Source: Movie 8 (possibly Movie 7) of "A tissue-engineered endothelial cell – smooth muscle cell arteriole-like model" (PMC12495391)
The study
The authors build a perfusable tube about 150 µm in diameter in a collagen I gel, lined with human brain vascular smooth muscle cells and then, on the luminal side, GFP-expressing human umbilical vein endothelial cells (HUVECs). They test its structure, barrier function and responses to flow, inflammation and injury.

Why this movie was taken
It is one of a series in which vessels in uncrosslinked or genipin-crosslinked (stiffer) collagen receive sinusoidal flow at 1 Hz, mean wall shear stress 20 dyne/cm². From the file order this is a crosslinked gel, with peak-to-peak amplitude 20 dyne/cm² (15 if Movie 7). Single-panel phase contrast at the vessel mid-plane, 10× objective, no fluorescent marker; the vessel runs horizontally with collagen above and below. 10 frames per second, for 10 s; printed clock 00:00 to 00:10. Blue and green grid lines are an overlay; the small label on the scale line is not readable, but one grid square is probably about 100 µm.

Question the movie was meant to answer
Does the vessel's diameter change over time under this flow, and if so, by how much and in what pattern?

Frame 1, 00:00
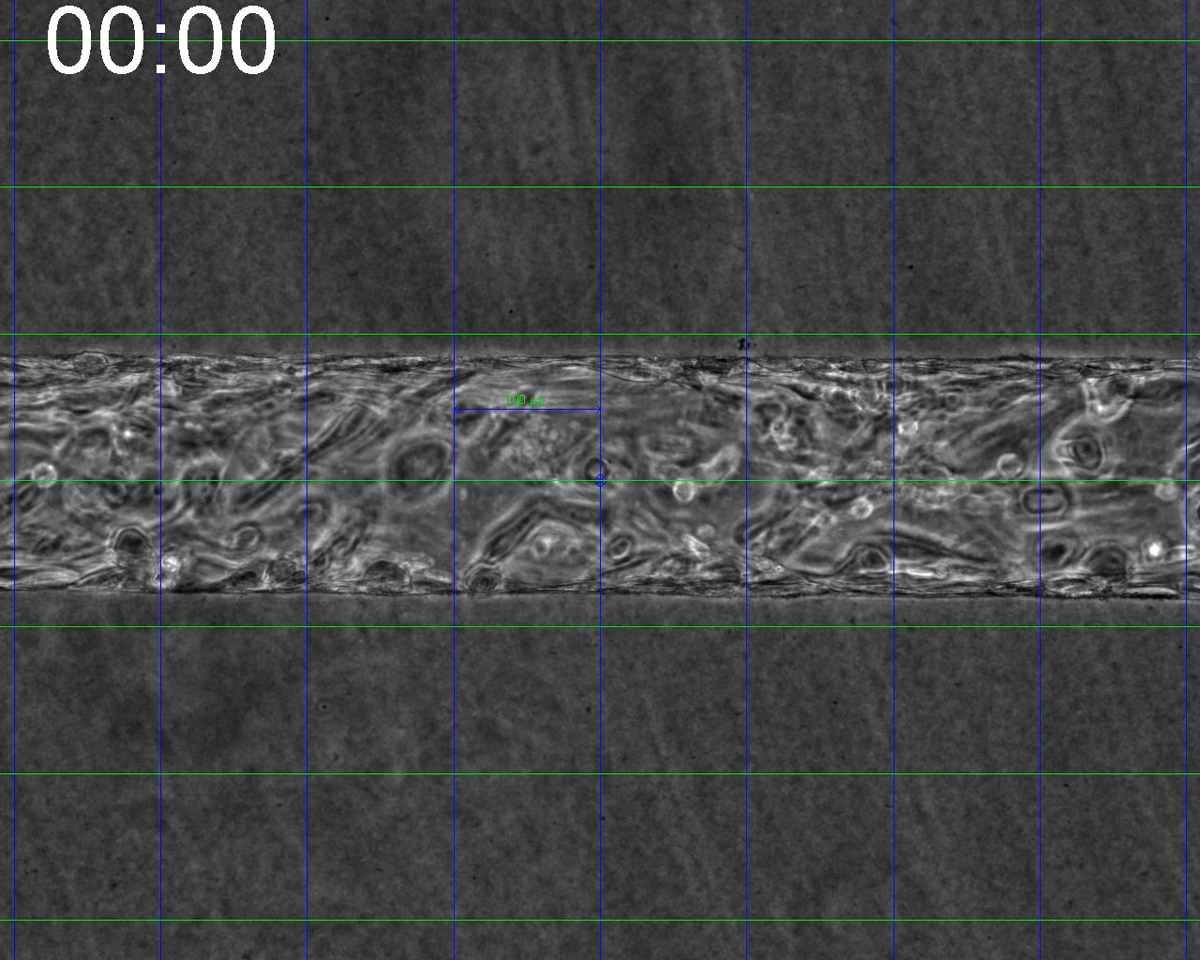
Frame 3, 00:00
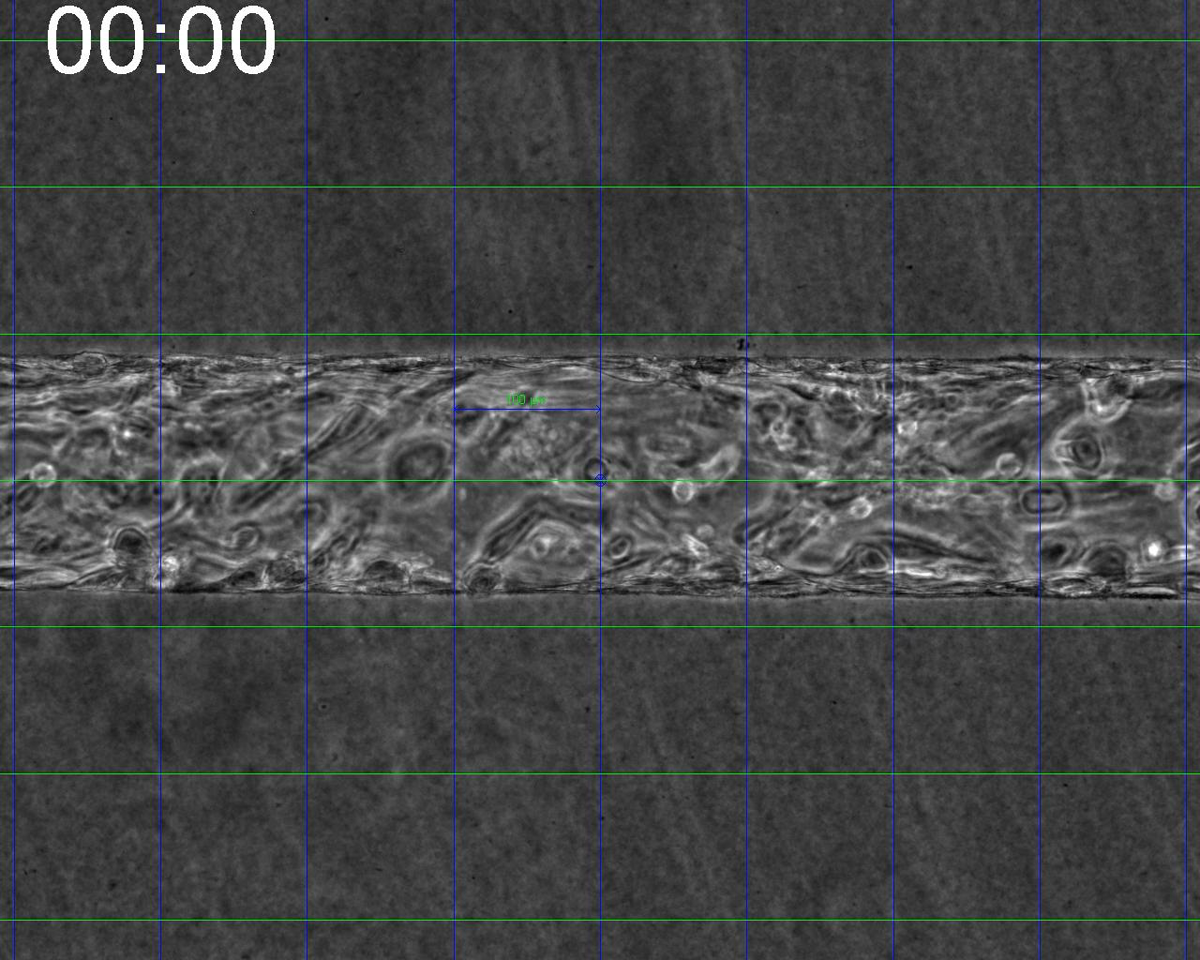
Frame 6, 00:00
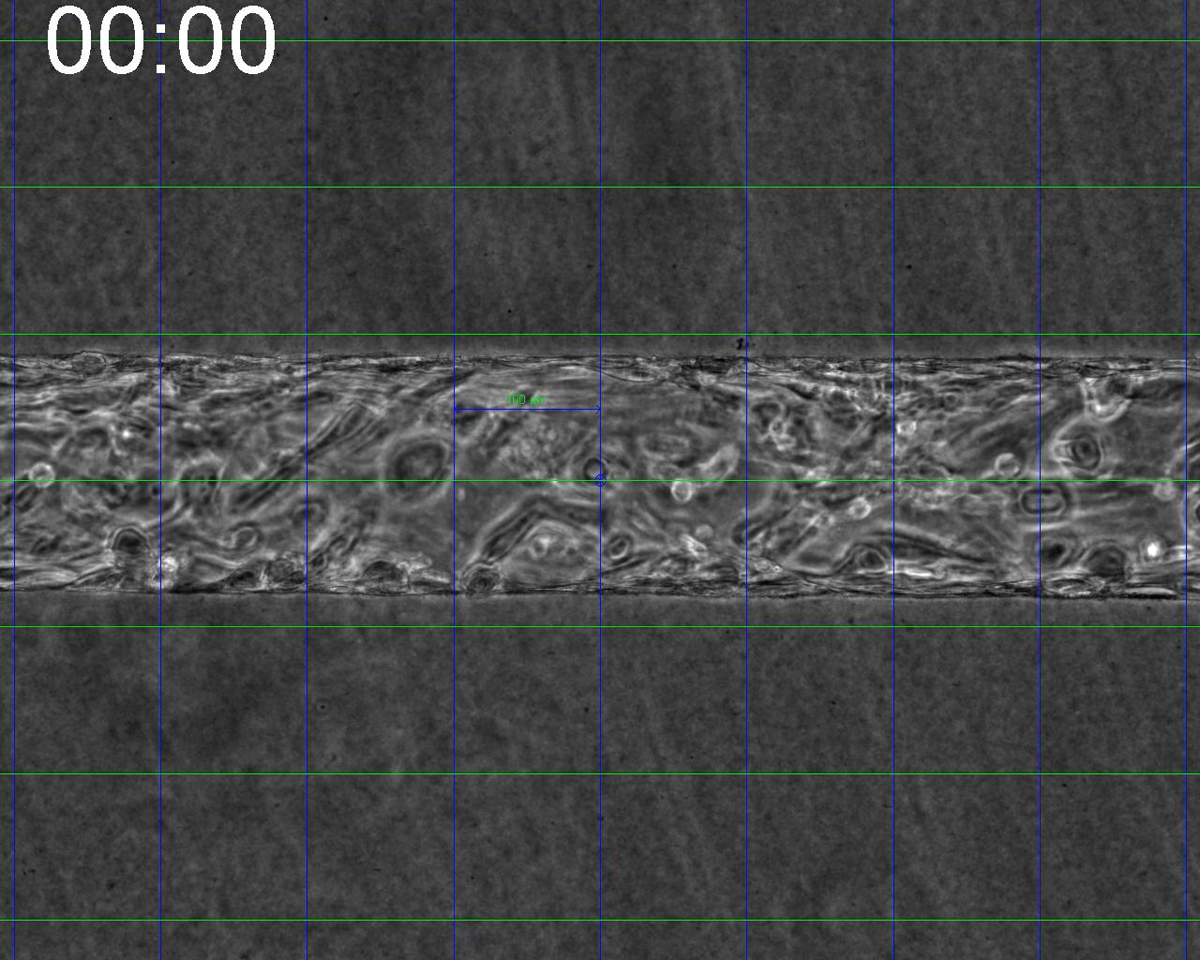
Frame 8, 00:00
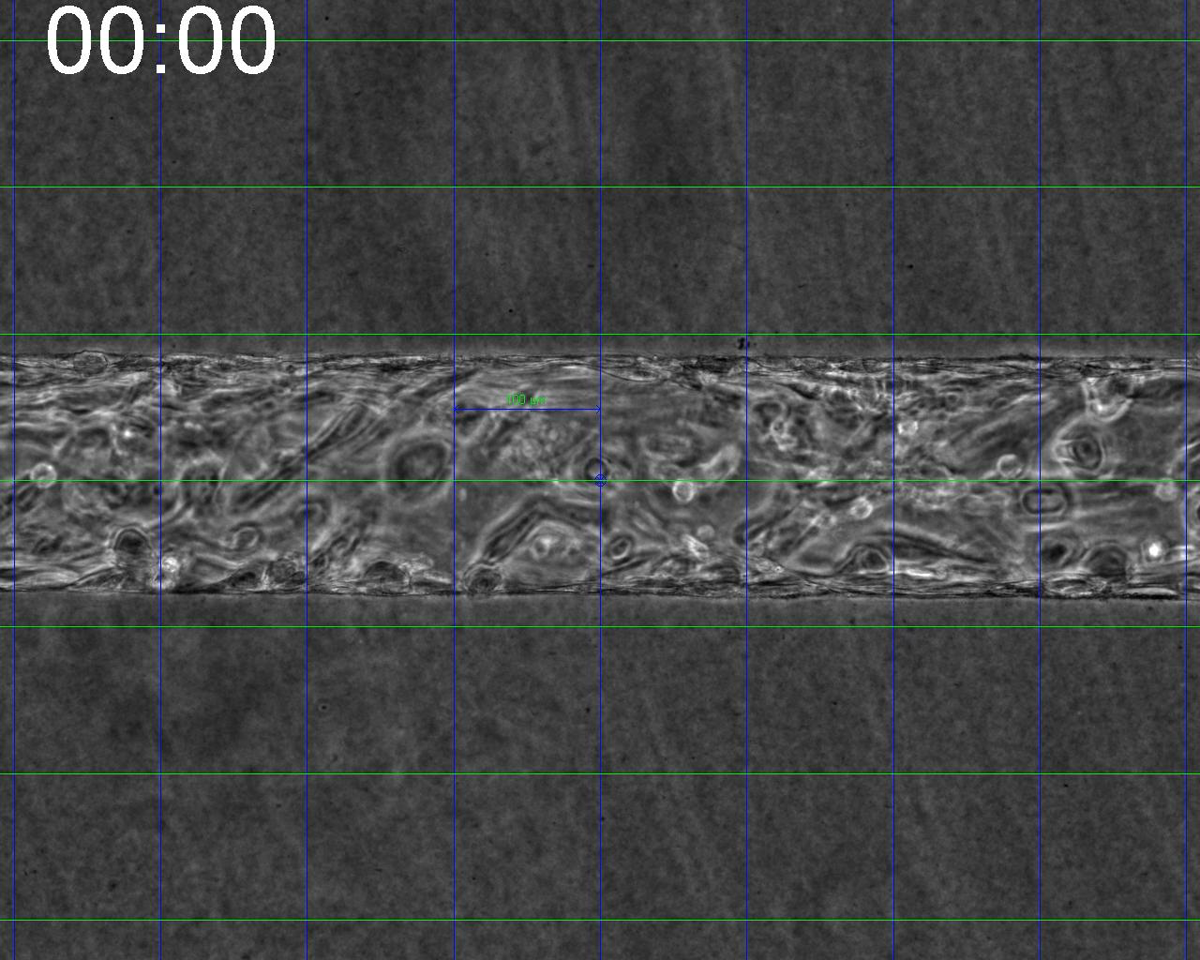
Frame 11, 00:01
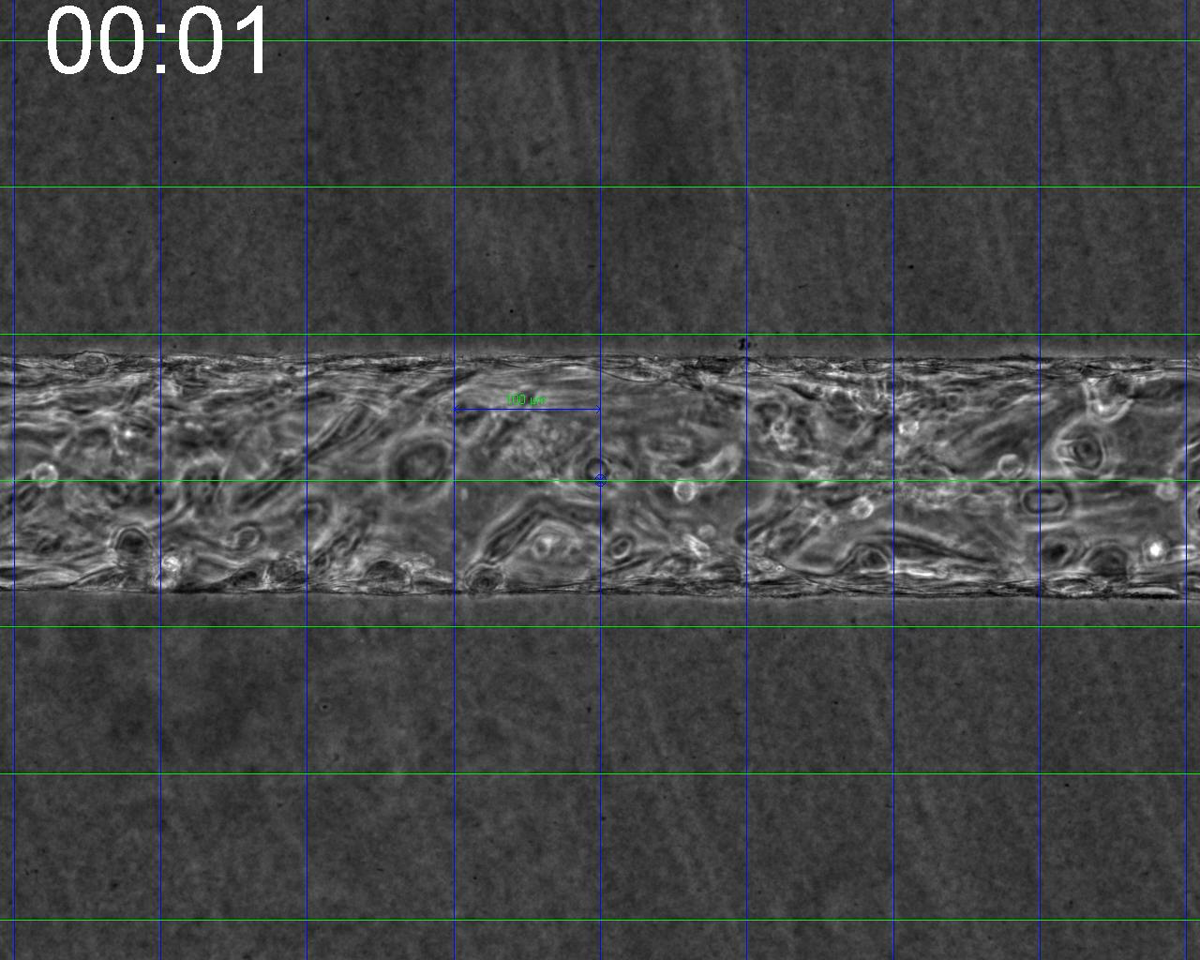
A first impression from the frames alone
The taper in the pulse may let the vessel measure its own gel stiffness, and the result looks stiffer than expected. My earlier measurements of this movie gave a diameter pulse that falls from about 1.35 to 1.0 µm over roughly 0.7 mm. It is not readable by eye in the contact sheets. Established mechanics: in laminar tube flow the pressure gradient is 4 x wall shear / diameter, so a 20 dyne/cm² (2 Pa) swing in a 165 µm tube gives about 48 Pa/mm. In thick elastic gel, fractional widening is about pressure / (2 x shear modulus). Inference: if the taper comes only from the pressure gradient, strain falls by about 0.2% over 0.7 mm, which implies a shear modulus near 8 kPa (about 6 kPa if the swing is 15 dyne/cm²). No absolute pressure is needed. This exceeds the roughly 4 kPa upper value I derived from published genipin-collagen moduli. Either the gel with its two cell layers is stiffer than expected, less shear is delivered than planned, or part of the taper has another cause. On the same assumptions the pulse would extrapolate to zero about 2 mm beyond the weaker end, where the pressure swing would have to vanish.

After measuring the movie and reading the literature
Vessel pulse weakens downstream; stiffness readout is unreliable
In one artificial small artery, filmed four times, each flow pulse widens the tube less at the right of the picture than at the left, but turning this taper into a gel stiffness gives values from 3 to 8 kPa for the same gel, so it is not a trustworthy measurement.

What cannot be tested comes first. Flow was never reversed and no pressures, flow direction or outlet distance are given, so the cause of the taper is open. All four crosslinked movies show one vessel, and the only other vessel shows no consistent taper (0 of 2 movies).

Within that one vessel the observation is sound. Each 1 Hz pulse widens the tube by about 1.3 µm, falling from 1.49 to 1.08 µm left to right, slope -0.51 µm/mm (95% -0.72 to -0.32). The same direction appears in 4 of 4 movies. A synthetic uniform pulse shows no taper through the same tracker, and cell-free gel tapers too. The profile is not a clean line: its departures repeat between movies (r = 0.74-0.94), which points to fixed local structure.

Reading the taper as gel stiffness is not supported. With nominal shear the formula gives 7.9, 7.2, 5.1 and 3.0 kPa from movies 8, 7, 6 and 5. Movie 5 is separate from the other three; those three overlap. The commanded amplitude changes four-fold but the pulse two-fold, as Fig. 4F also shows. So either delivered flow or pressure is not nominal or the model is wrong; the nominal shear cannot be used in either case.

The model itself also fails a check. It needs gel motion to fall as 1/r, but the measured exponent is about -0.2 to -0.25 in 4 of 4 movies. The tracker recovers a true 1/r field as -0.97 to -1.00, and an elastic gel of the stated cross-section cannot reproduce the slow decay. Seepage of fluid pressure into the gel would fit, but a magnification change, out-of-focus texture or video compression could contribute. In the uncrosslinked vessel, five sharp features give mixed results, one of them below 1/r, so this is not claimed for other gels.

A viscous pressure drop probably contributes to the taper, since relative slopes are similar at all amplitudes, but a stiffness gradient fits that equally well.

"Stiffer than expected" is less surprising than it seems. The paper quotes E = 3.3 kPa. Earlier inflation of the same material by this laboratory (PMC6764995) implies, by my arithmetic, an effective shear modulus of 4-8 kPa. A gap between compression and inflation can thus be derived from printed data.

The source paper reports mean dilation and its dependence on stiffness; I found no taper or gel displacement in its text or Figs 1 and 4. What remains new is a position-resolved taper in one vessel. Flow reversal, pressures at both ends and beads in the gel would settle it.

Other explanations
(1) Gel truly stiff in inflation, about 8 kPa: about 20%. For: the same laboratory's inflation of the same material (PMC6764995, a check: about 6% dilation when a 5 cm H2O head was tripled) implies, by my arithmetic, G of about 4 kPa (half the added head at mid-vessel) to 8 kPa (all of it), against E = 3.3 kPa in compression. Against: 3-8 kPa across movies; non-1/r field. (2) Delivered shear or pressure differs from nominal: about 60% as a contributor. For: pulse 0.66, 0.79, 1.11, 1.34 µm for nominal 5-20, a two-fold change for a four-fold command; Fig. 4F agrees; Fig. 4 panels say '±' where Methods say peak-to-peak. If this is the whole story, a single modulus is not excluded, but cannot be obtained from nominal shear. (3) Stiffness, coverage or confinement varying along the tube: about 40% as a contributor; inseparable without reversal. (4) Artefact as cause of the taper: about 5%. For the slow gel decay an optical or codec contribution is likelier, about 25%: gel texture is faint and may lie out of focus. (5) Cell layers stiffening the wall: plausible, not measured.

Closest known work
PMC6764995 (opened) is nearest: same laboratory, same genipin-crosslinked 7 mg/mL collagen, dilation linear in transmural pressure and stiffness-dependent, with compression moduli. Same: dilation as a readout of gel stiffness. Left as new: only the position-resolved taper and the slow-decaying gel motion. PMC12495391 (source, opened): mean pulsatile dilation, no taper. PMC5819713 (opened): stiffness of collagen gels, no dilation in the passages read. PMC8019357 (opened): microvessel under cyclic stretch, driven by a membrane rather than flow. PMC5442161 (abstract only): shear modulus from flow shear and bead displacement; different geometry.

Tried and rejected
Edge-contrast or cell-texture artefact as cause of the taper (taper also in cell-free gel and lumen-wide strain). Tracker bias (synthetic pulse flat, null zero, 1/r recovered). Resting-diameter taper. Confined elastic gel as sole reason for slow decay. Axial drag as an independent modulus check: abandoned, because axial motion is mostly whole-field and in quadrature. Uncrosslinked taper: first run clipped its search, repeated wider, still unresolved. Slow decay in the uncrosslinked gel: mixed. Of 5 outside features in movie 1, relative to the wall on the same side, 0.84 at 220 µm and 0.61 at 282 µm are well above 1/r (about 0.48, 0.38); 0.61 at 204 µm and 0.74 at 155 µm are slightly above (0.52, 0.68); 0.41 at 164 µm is below (0.65). The top and bottom walls also move unequally there (5.8 and 9.3 µm), so no claim is made for that gel. One call failed for lack of OpenCV.

